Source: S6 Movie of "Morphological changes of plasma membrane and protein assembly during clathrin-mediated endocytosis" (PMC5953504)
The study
The authors combine high-speed atomic force microscopy (AFM) with confocal fluorescence microscopy to follow the shape of the plasma membrane and the proteins of clathrin-mediated endocytosis in living COS-7 cells (monkey kidney, fibroblast-like).

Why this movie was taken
It is part of a set testing actin inhibitors. CK666 inhibits the Arp2/3 complex, which makes branches on actin filaments. Left panel: before addition of CK666; right panel: after addition. It is not stated whether both panels show the same cell or area, or how long after addition the right panel begins. Both panels are greyscale AFM images of the cell surface, with no fluorescence shown; brighter presumably means higher. The paper measures clathrin-coated pits as openings of about 150-400 nm and caveolae as about 80-120 nm; no marker here tells them apart. Thin horizontal streaks can come from the tip skipping on a scan line. Images every 10 s, at 28 °C; each panel is presumably 6.0 × 4.5 µm. No clock or scale bar is printed.

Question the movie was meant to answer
Does inhibiting Arp2/3 change how membrane pits behave, including how long they last and how they close?

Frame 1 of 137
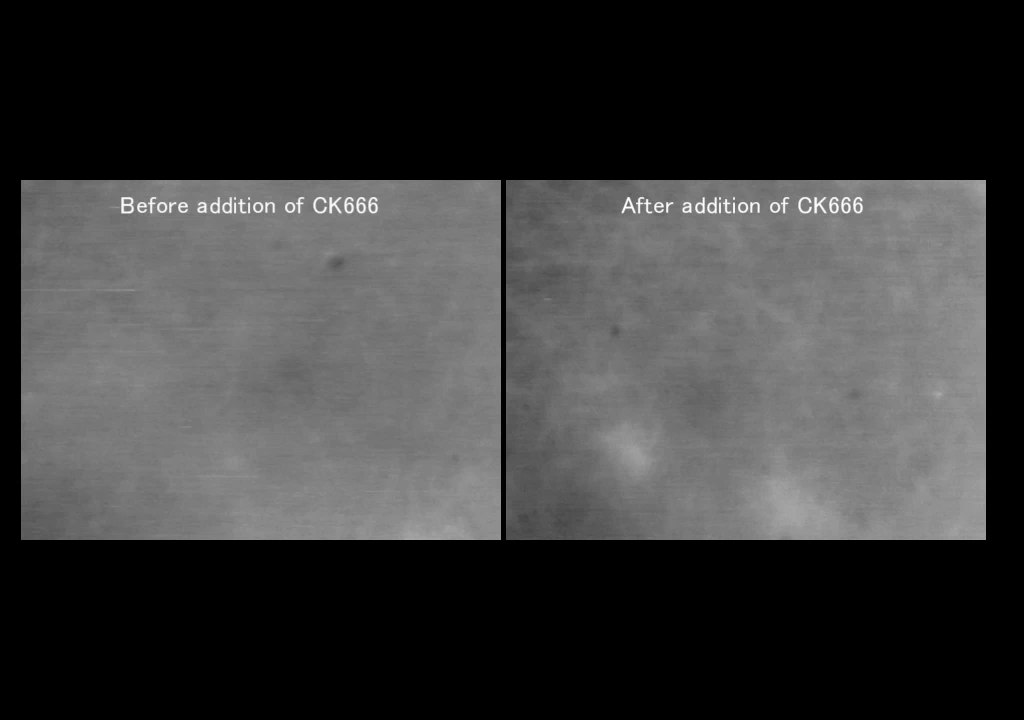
The plasma membrane of a COS-7 cell lies over a thin actin cortex, and AFM is tracing its outer face. At a clathrin-coated pit, adaptors and clathrin assemble on the cytosolic side and bend the membrane inward. Dynamin then cuts the neck, and the opening disappears from the surface. Work in yeast and mammalian cells shows that Arp2/3 nucleates branched actin around many pits, where it can push the membrane inward and help close the neck, especially under high tension. CK666 holds Arp2/3 inactive, so the comparison asks how pit lifetime and closure depend on new branches; existing filaments and unbranched actin may persist.

At this moment the untreated membrane is mostly smooth, with one distinct pit roughly 160 nm across at half depth, a size that fits a clathrin-coated pit, and two much fainter, smaller dips. The CK666-treated membrane also has a small, sharp pit, nearer 100-130 nm, which could be a caveola or a narrow clathrin pit, plus fainter, shallow dips that may be pits forming or closing. Its broad mounds, over half a micrometre wide, probably reflect cortex or organelles beneath the membrane. Indentations therefore exist with Arp2/3 inhibited, but one frame cannot reveal their age or fate, and differences between panels may simply reflect different areas.

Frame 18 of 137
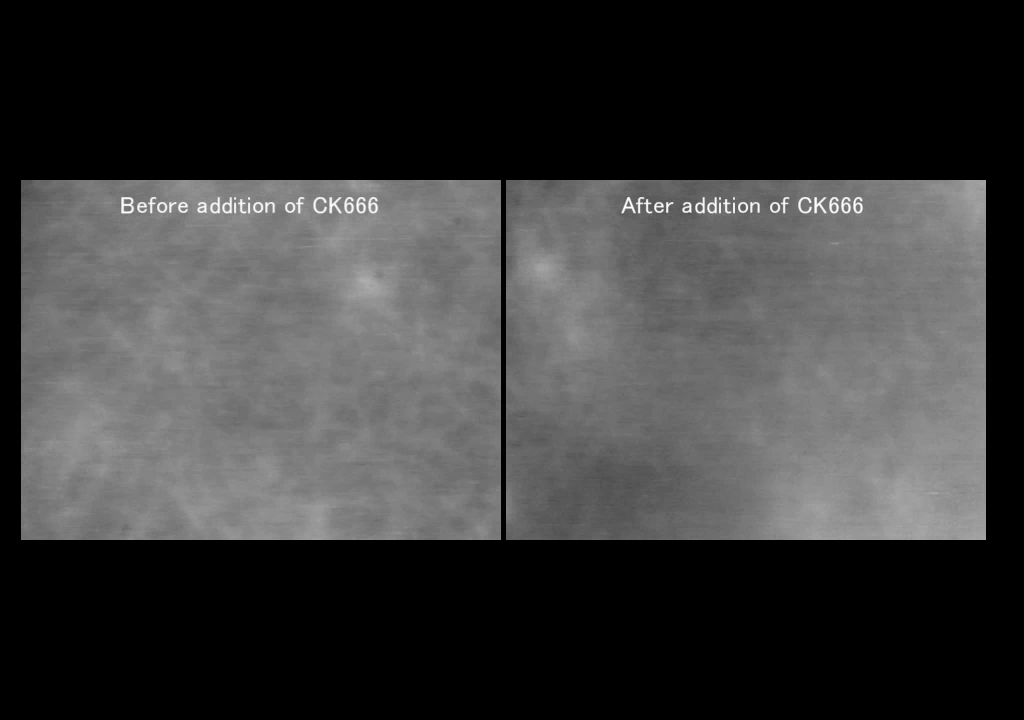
The untreated cell closes two pits under swellings in this 170 s interval, probably by driving membrane over the mouth with actin. A faint pit near the edge of the imaged area is lost early; by 30 s a compact swelling about 160 nm wide stands there, and it is gone by 80 s. The large pit, about 150 nm wide, is open from the start for about 130 s. Its rim then rises on one side, and within a further 20-30 s a local swelling stands where the opening was. In COS-7 cells such one-sided bulges depend on N-WASP and Arp2/3 [PMC10393992], but without fluorescence here a cortical bulge remains possible. A smaller neighbouring pit, faint at first, is gone by 110 s with only a tiny rise beside it, perhaps a caveola or an aborted pit.

With Arp2/3 inhibited, the initial pits vanish within about 60 s, two without any cap and two leaving only a faint, low rise. New ones form nearby, including two that deepen over about 60 s and then disappear within 10 s while still deep, so CK666 does not block opening or loss of openings. Broad mounds shift nearby, making a pit-specific swelling hard to identify. Whether these closures are complete scissions or temporary depends on whether openings return.

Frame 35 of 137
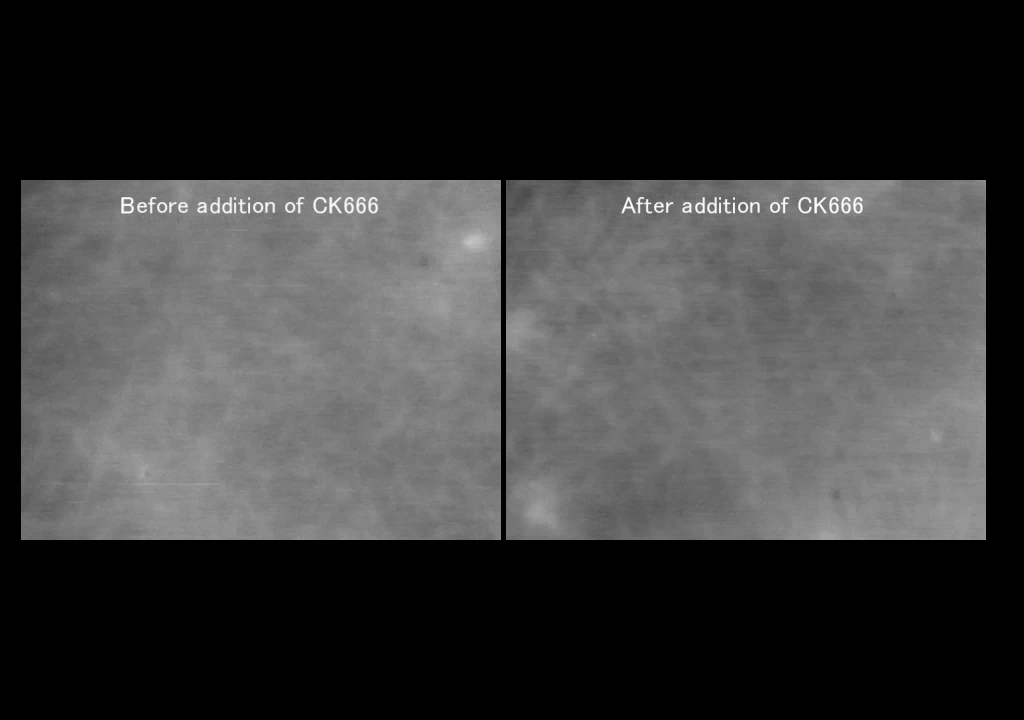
The untreated cell repeats the one-sided closure. A pit about 130 nm wide deepens roughly a micrometre from the last closure, whose swelling has subsided, and stays open for about 100 s. One lip then rises, and within 30 s a swelling about 200 nm wide at half height covers the mouth. That repetition favours a closing step driven from one side, probably by branched actin beneath one lip. A smaller, shallow pit elsewhere, under 100 nm wide, persists for almost as long with a ragged raised rim, and another pit opens in the last 20 s. A cortical mesh shows briefly through the membrane and then fades, perhaps as tip contact or cortex changes.

With Arp2/3 inhibited, at least four small pits open. Two are replaced at the same spot by small bumps, about 150-190 nm wide, one after about 60 s and the other after about 90 s; a third fades after about 80 s with no clear cap. A pit-specific swelling is therefore now visible under CK666. These bumps stand less than half as high above their surroundings as the untreated cap, consistent with less branched actin, but residual Arp2/3, other actin nucleators or different pit types could explain it, and so few events do not establish a drug effect.

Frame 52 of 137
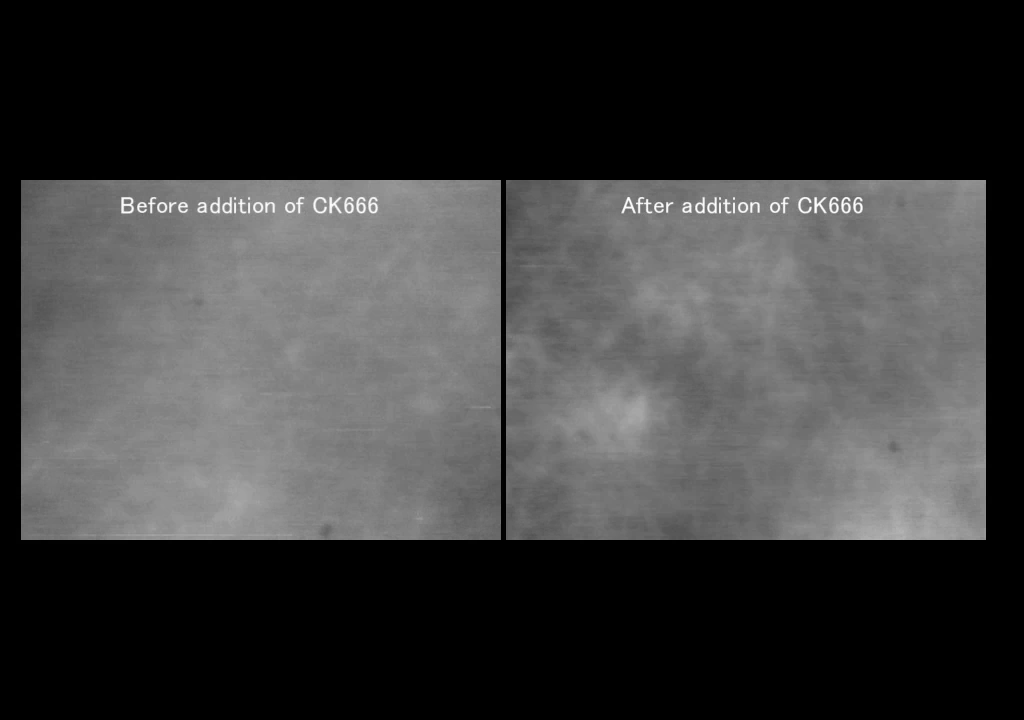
The untreated cell closes two more pits with swellings. The small, ragged-rimmed pit is covered at 10 s by a compact swelling about 150 nm wide that has flattened by 30 s. The pit near the previous closure stays open to 90 s, about 110 s in all; within the next 10 s a compact swelling replaces it, and this is nearly flat after a further 20 s. The preceding swelling also subsides within 20 s, so the closing force seems brief, fitting a burst of actin that assembles and disassembles quickly, although actin itself is not seen. A broader swelling with no pit before it comes and goes within 30 s, so the cortex can bulge on its own. Elsewhere a pit about 150 nm wide, first faint, deepens and remains open for about 110 s, and another faint pit opens at about 110 s.

With Arp2/3 inhibited, the pit open at the start gives way to a small bump within 20-30 s, further evidence that CK666 does not abolish capped closure here. Another pit opens at about 80 s and persists to the end. A mound about 1 µm wide rises over the last minute with no visible pit preceding it. It is too broad for a typical pit closure and probably reflects cortical remodelling or an organelle pushing from below, so the cell interior remains mobile.

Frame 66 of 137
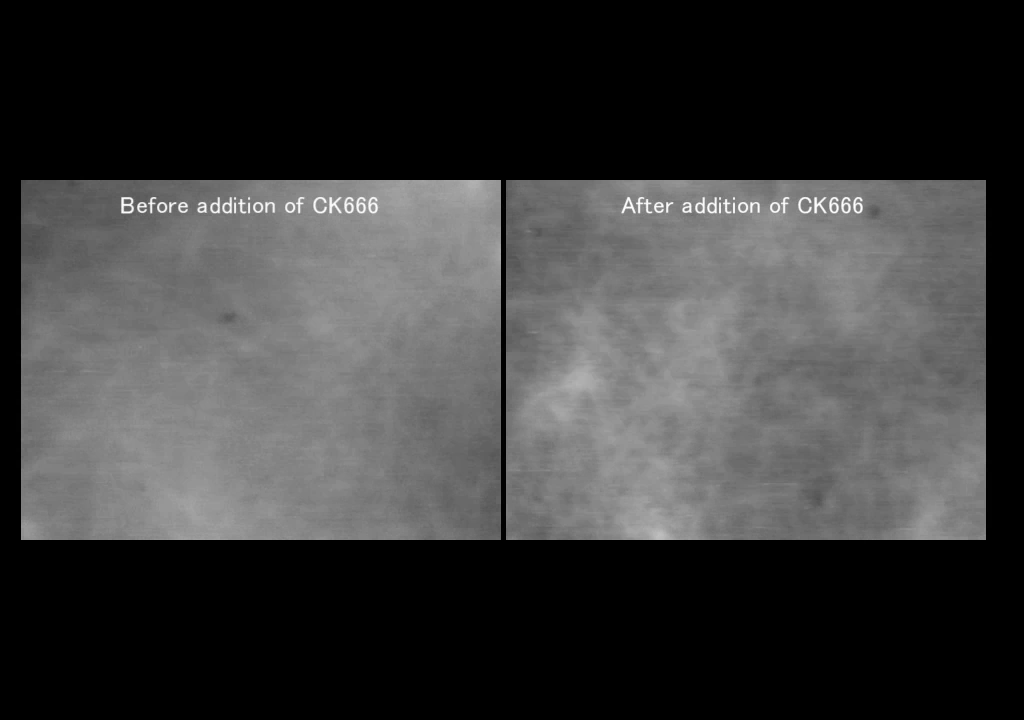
The untreated cell holds one pit open for the whole 140 s, and it roughly doubles in depth signal while its mouth widens from a faint dot of about 120 nm to an elongated opening of about 130 by 220 nm. This fits a clathrin pit still growing rather than nearing closure. A second pit, at the edge of the imaged area, grows a lip at 30 s and is covered by 40 s with a small bump that flattens by 70 s, another capped closure. Both pits shift together, so this is shared cell or stage drift.

With Arp2/3 inhibited, the broad mound collapses within 20 s, supporting a transient push from below. A fibrous mesh then shows through the membrane, so some cortical network apparently persists, though tip force affects its visibility. The earlier pit disappears within 10 s from full depth, with no cap; a pit reappears at the same drift-corrected spot from about 40-60 s and is lost again by 100 s. This is either reopening or a new pit at a favoured site. Another pit opens for about 50 s and then also vanishes within 10 s, still deep and uncapped. New pits are open at the end, so initiation continues.

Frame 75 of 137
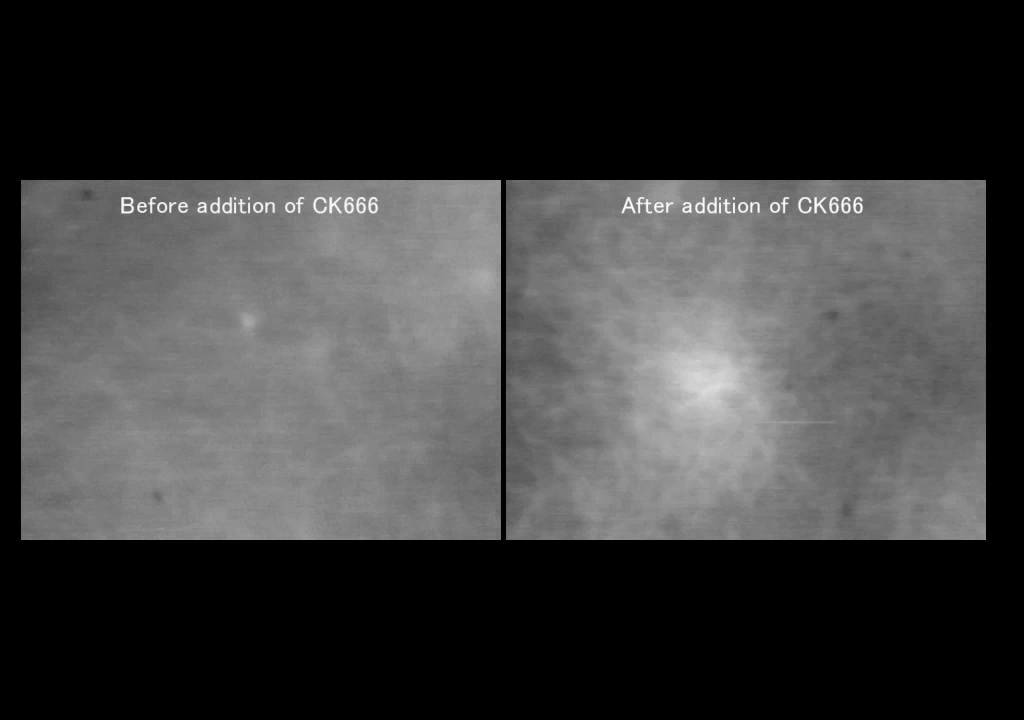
The untreated cell closes the pit that had been enlarging. Counted from its first faint appearance, its mouth has been open for nearly 290 s. Over about 60 s the elongated mouth turns and becomes shallower, but it does not narrow: it is still about 130 by 230 nm when a bright lip rises on one side at 80 s. Within the next 10 s, a compact swelling about 200 nm wide stands at the drift-corrected spot. The floor may rise or the coat may rearrange first, but covering the mouth is again rapid and one-sided, as expected if branched actin lifts one lip. Two smaller pits open elsewhere and have lasted about 90 and 70 s so far, one of them at the edge of the imaged area.

With Arp2/3 inhibited, a broad mound rises again, reaching over 1 µm within 90 s. Its recurrence suggests a cortical or organelle push that does not need new Arp2/3 branches, if inhibition is effective. Around it, three pits that had stayed open for about 60-80 s vanish within 10 s each, with no clear cap. At two of these spots an opening is back within 20-30 s, so those losses look like reversible closure, or repeated initiation at one site, rather than scission. Another pit opens and persists for at least 50 s.

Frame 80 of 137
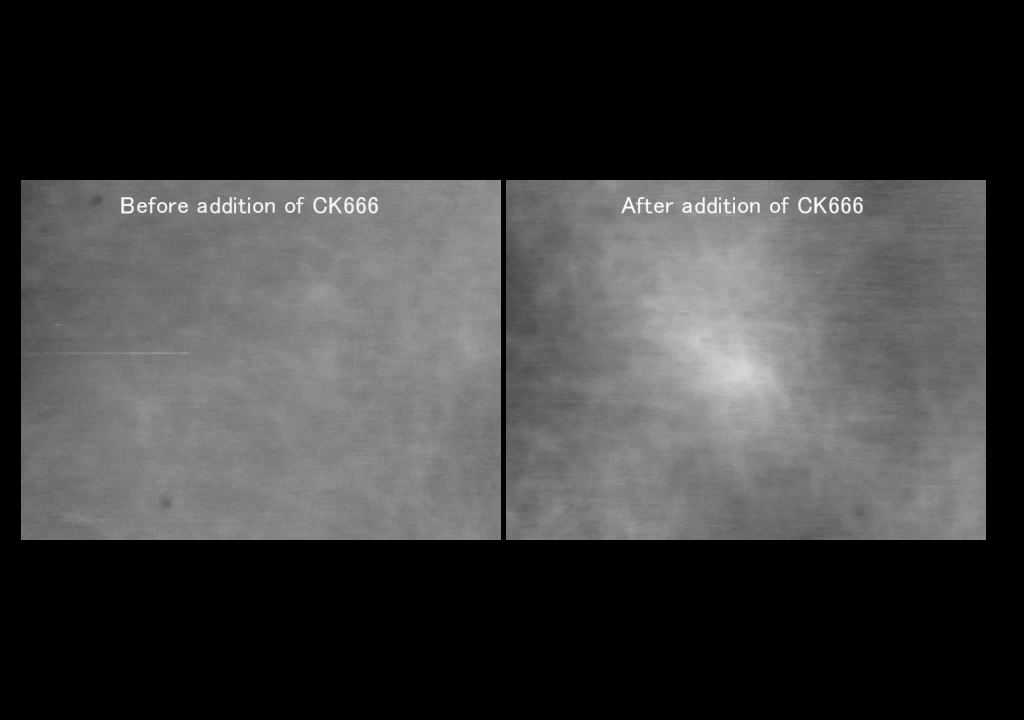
The untreated cell flattens the swelling left by its last closure: it has dropped to about 60% after 10 s, is faint by 20 s and is gone by 30 s, with no pit reopening there. Such quick relaxation fits a short-lived actin cap that disassembles after scission, as after the earlier closures. The two pits that opened in the previous interval stay open throughout, so they have now lasted about 120 and 140 s and may be maturing clathrin pits. A low swelling about 250 nm wide rises elsewhere by 40 s with no pit beneath it, probably cortical.

With Arp2/3 inhibited, a small pit beside the broad mound deepens over 10-20 s and then vanishes within 10 s, without a visible cap. A second pit farther from the mound stays open for 40 s and is lost in the last 10 s, while a third becomes faint. Closure without new branched actin could explain this, but the last image is softer, so the latter two may still be present. The mound stays raised and becomes elongated, probably as cortex or an organelle moves beneath it.

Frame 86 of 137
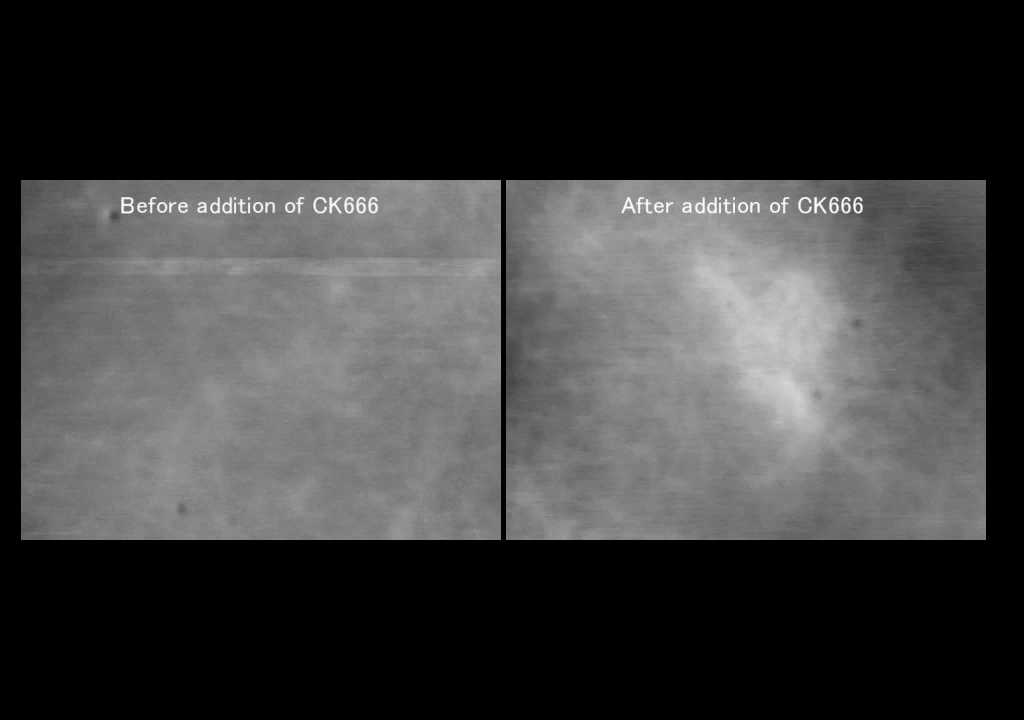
The untreated cell appears to be starting another one-sided closure. Both pits stay open for the full 60 s, but in the last 20-30 s a small bright lip rises along one side of the pit near the edge of the imaged area. Earlier closures began this way, probably with branched actin lifting the membrane beside the mouth, but this pit is not yet covered. The other pit shows no rim change.

With Arp2/3 inhibited, the cell keeps making and reopening pits. One at the mound's margin is faint at first, then clear by 30 s, deepest at about 40-50 s and slightly weaker at 60 s. At roughly 130-150 nm, it could be a small clathrin pit. Nearby, the pit that had just been lost is back at the same drift-corrected spot within 10-30 s and becomes at least as deep as before, so that loss was not a completed scission unless a new pit formed on the same site. A third, on the opposite side of the mound, lasts only about 30 s and vanishes without a compact cap, perhaps an aborted pit or a caveola. The mound's single peak spreads into branching ridges, so the material beneath is still rearranging.

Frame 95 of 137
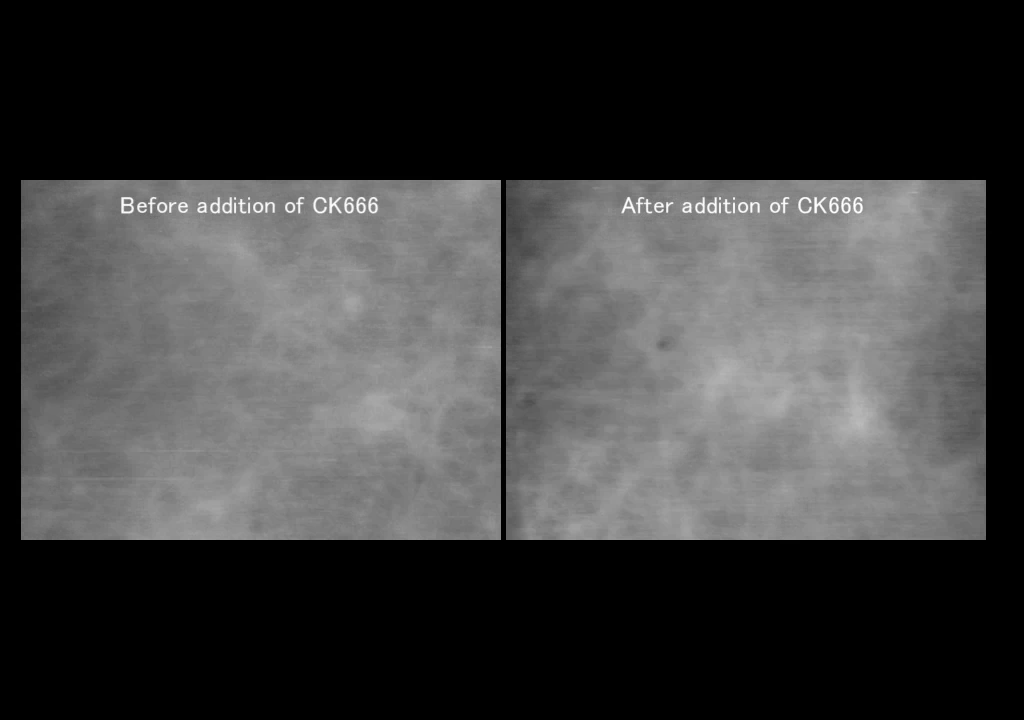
The untreated cell completes the one-sided closure that had begun: within 10 s the raised lip gives way to a compact swelling over the pit near the edge, and it is gone by 30 s. The second pit, open for about 230 s in all, is still clear at 20 s, but a smaller bump covers it at 30-40 s and disappears by 50 s. Both fit a brief actin cap around scission. A faint neighbouring dip is clearest at about 30-60 s and then weakens as it drifts toward the margin, with no cap. The swelling that arose earlier without a pit persists, now about 160 s old, and a second broad rise without a preceding pit appears at the end, so both probably reflect cortical movement.

With Arp2/3 inhibited, the two pits at the mound's margin disappear, one within 10 s and the other between 30 and 40 s, without clear caps. New pits continue to open: one on the mound is lost by 60 s, another lasts about 60 s and vanishes within 10 s while still deep, and a third, first seen at 50-60 s, deepens and remains distinct. The mound meanwhile sinks into smaller peaks, probably as its supporting cortex or organelle rearranges, so weak caps there could be missed.

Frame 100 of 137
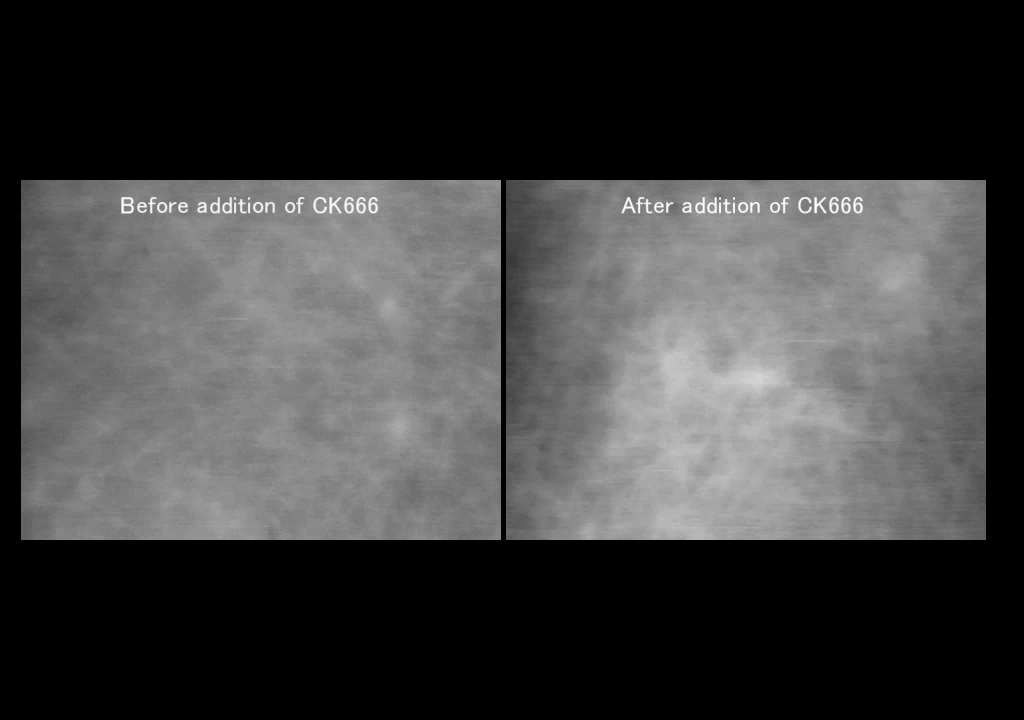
The untreated cell has no clearly resolved pit over these 50 s, so this interval adds little about closure. It keeps two compact swellings: the older, present for over 200 s, does not fade, and the other condenses from a broad rise into a bump about 250-300 nm wide by 30 s. Neither replaces a visible pit, and both outlast the earlier caps, so local cortical actin or a vesicle below is at least as likely as endocytic closure.

With Arp2/3 inhibited, the cell loses the distinct pit within 10 s, about 50 s after it first appeared. A bump rises a few hundred nanometres away by 20-30 s; it could be a delayed cap, but it merges into the growing mound. A second pit deepens over 20 s, then vanishes within 10 s without a cap. The membrane then rises again over roughly 2 µm, fastest in the last 20 s, with sharp ridges, probably cortex or an organelle pushing from below. Such motion might itself flatten or hide nearby pits.

